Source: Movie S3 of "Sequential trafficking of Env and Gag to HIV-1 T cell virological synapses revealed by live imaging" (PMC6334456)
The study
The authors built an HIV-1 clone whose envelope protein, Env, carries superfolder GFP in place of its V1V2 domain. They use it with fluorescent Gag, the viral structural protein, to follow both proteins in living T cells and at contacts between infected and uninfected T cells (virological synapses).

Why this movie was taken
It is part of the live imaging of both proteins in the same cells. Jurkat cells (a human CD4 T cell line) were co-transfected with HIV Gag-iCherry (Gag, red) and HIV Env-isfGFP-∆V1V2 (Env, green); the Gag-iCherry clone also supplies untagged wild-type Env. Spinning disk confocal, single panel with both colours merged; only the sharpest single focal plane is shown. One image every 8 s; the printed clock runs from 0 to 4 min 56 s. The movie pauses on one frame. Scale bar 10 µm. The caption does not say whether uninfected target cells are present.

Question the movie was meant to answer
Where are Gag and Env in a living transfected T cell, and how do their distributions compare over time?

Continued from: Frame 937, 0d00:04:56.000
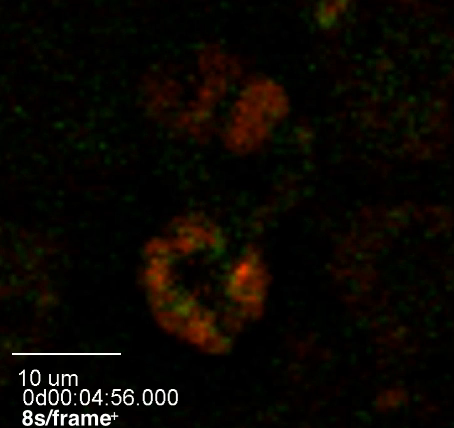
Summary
In HIV-producing T cells, Gag is made in the cytosol and assembles at the plasma membrane, whereas Env travels through ER, Golgi and endosomes; infectious budding needs both at one membrane. Here, two neighbouring Jurkat cells keep them largely apart. The upper cell repeatedly pushes out lobes, first by 16–24 s, then near 56, 72, 88, 144, 192, 240 and 296 s, at about 0.3–0.5 µm/s. Gag fills them within seconds, far faster than the 8–9 min a single bud needs to assemble (PMC2766258), and reappears elsewhere, as in one crescent at 152 s, an arc at 224 s and separate lobes by 296 s. Blebbing that moves cytosolic Gag probably explains this. The upper cell's Gag in this plane also rises or falls by up to about twofold within 8–16 s while the lower cell's hardly changes, so cytoplasm moves between levels too, by flow or as the cell rolls. Fresh lobes lack Env, although weak Env is present in the older Gag compartments at 120–128 and 176–200 s. Most Env lies in or near the lower cell. Env between the cells builds up to 144 s and halves after 216 s; its owner stayed uncertain. The lower cell shows a patchy mesh at first, probably because the plane grazed it, then mostly peripheral Gag outside Env around a probable nucleus, with some mixing.

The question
The movie answers the question partly. Gag lies mainly in peripheral cytoplasm or at the membrane, and fills the upper cell's changing lobes. Env lies mostly inside the lower cell's Gag rim and in the Gag-poor zone between the cells. The clearest comparison is the pause at 152 s, with each protein shown alone: the upper cell's outlined Gag crescent has almost no Env above background, while in the lower cell Env peaks about 0.6–2.4 µm inside Gag, overlapping at one flank and the outer pole. At 192 s the upper cell's new lobe lacks Env while its older remnant, with similar Gag, holds some. Another GFP-tagged Env in Jurkat cells was likewise mainly perinuclear (PMC8781834). Weak Env, untagged wild-type Env, one focal plane and no membrane or organelle markers leave surface Env and budding sites unresolved. No synapse is demonstrated.

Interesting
1. The upper cell's Gag shifts between lobes in 8–16 s, for example between 144 and 176 s, and new lobes receive Gag without Env. Much of it may be unassembled cytosolic Gag carried by bleb flow that leaves organelles behind. I am moderately sure; a membrane dye, a free cytosolic fluorophore and fast z-stacks would test this and separate flow from rolling, as would blebbistatin and assembly-defective Gag.

2. At 152 s Env lies along the rim opposite the Gag crescent. This cell may be polarised, with Env-bearing organelles toward its rear. I have low confidence, because that Env could partly be the neighbour's, and in other polarised T cells Gag itself joins surface Env at the uropod (PMC2965768), which it does not do here; uropod, Golgi and recycling-endosome markers, with differently labelled cells, would test it.

3. The lower cell has brighter Gag spots on its flanks in many images from about 100 s on, one with Env beside it at 296 s. They could be sites where Gag assembles and Env arrives, internal clusters, or a rim cut edge-on. I have low confidence; TIRF or super-resolution imaging with surface-only Env labelling, and a Gag matrix mutant that blocks Env incorporation, could separate these.

